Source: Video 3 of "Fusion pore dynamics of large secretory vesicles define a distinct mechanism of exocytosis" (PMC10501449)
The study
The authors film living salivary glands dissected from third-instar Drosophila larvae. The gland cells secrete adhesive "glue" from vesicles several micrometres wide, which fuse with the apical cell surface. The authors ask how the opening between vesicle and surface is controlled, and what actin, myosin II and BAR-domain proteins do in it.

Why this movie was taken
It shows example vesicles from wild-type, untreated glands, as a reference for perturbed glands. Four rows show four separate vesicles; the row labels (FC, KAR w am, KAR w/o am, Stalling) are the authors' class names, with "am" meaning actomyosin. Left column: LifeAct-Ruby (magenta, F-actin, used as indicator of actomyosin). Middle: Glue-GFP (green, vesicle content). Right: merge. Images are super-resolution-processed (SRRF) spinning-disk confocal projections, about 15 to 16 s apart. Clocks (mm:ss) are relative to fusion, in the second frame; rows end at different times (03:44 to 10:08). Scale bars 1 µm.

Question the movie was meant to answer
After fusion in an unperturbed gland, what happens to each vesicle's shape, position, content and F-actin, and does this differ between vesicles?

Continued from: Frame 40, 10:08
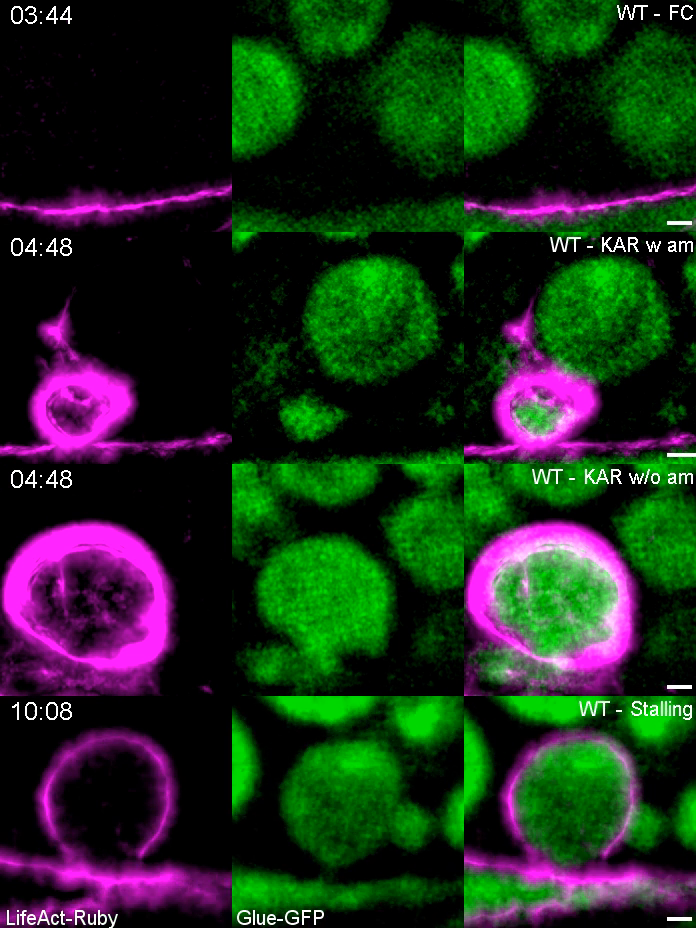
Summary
The gland cell releases viscous glue by fusing giant vesicles with its apical membrane. In earlier work, fusion triggers actin assembly around the vesicle and myosin II squeezes it (PMC4686765, PMC10038153). Here, four vesicles followed different courses. The FC vesicle opened widely and lost much of its glue by 00:32, before visible actin. Patches appeared from 00:48, and by 01:52 it had nearly merged with the surface. The other three first brightened and kept their cargo, probably as the pore changed acidity and hydration. "KAR w am" gained a coat from 01:36, shrank inside it by 02:40, and ended at 04:48 with a glue remnant in a dense shell. "KAR w/o am" stayed full and uncoated for about four minutes, swelled a second time at 03:44, then built a coat from 04:00 and began contracting by 04:48. The stalling vesicle was coated by 01:52 and held its volume until about 03:28. Its coat then thinned and partly recovered while the vesicle shrank slowly, from about 6.0 to 4.9 µm wide, and its glue signal halved to the lumen's level. It was still tethered at 10:08. Release probably depends on both pore resistance and coat tension.

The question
The movie answers this partly. It clearly shows that unperturbed vesicles differ: collapse into the surface with early emptying (FC, 00:32–01:52), shrinkage under a dense coat with glue retained (KAR w am, 02:40–04:48), prolonged fullness without a coat before late coating (KAR w/o am, 02:40–04:48), and a coated, tethered vesicle that never squeezes but shrinks and dims over minutes (stalling, 03:28–10:08). Actin therefore accompanies contraction but does not guarantee it. Position is less clear: "KAR w/o am" moved inward together with the cortex and its neighbours. Pore closure and reopening are not resolved, so kiss-and-run rests on the authors' labels and indirect evidence. Both KAR recordings end before a final fate. One example per class gives no frequencies, and LifeAct does not report myosin activity.

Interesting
First, the FC vesicle lost most of its glue before visible actin recruitment. Membrane tension or internal pressure may drive early outflow through a wide pore. Confidence is moderate, because thin actin could be missed; faster volumetric imaging with acute actin or myosin inhibition would test it.

Second, the "KAR w/o am" vesicle widened by about 5% and dimmed at 03:44, one frame before actin appeared, repeating the swelling seen at its first fusion. A closed first pore followed by a second fusion would explain this; renewed widening of, or delayed signalling at, an open pore could too. Confidence in the delay is high, in refusion moderate. Lumenal dye entry, imaged with a PI(4,5)P2 or Rho sensor, would separate them.

Third, the stalling vesicle's glue fell to the lumen's brightness while a faint glue strand came and went at its neck (03:12–10:08), suggesting slow exchange through a narrow or flickering pore. Confidence is moderate for loss or dilution, since neighbours and lumen dimmed far less, and low for flicker, since the strand could leave the imaged volume; re-acidification could also quench GFP. A pH-insensitive cargo tag with lumenal dye would test it.

Fourth, a neighbour of "KAR w am" acquired actin and lost glue beside the coated vesicle (02:56–04:32), which could be compound fusion draining a deeper vesicle through one outlet. Confidence is low, since independent fusion outside the plane is possible and earlier work found no compound exocytosis in untreated glands (PMC4686765). Photoactivating glue in one vesicle while imaging membrane in three dimensions would reveal transfer.

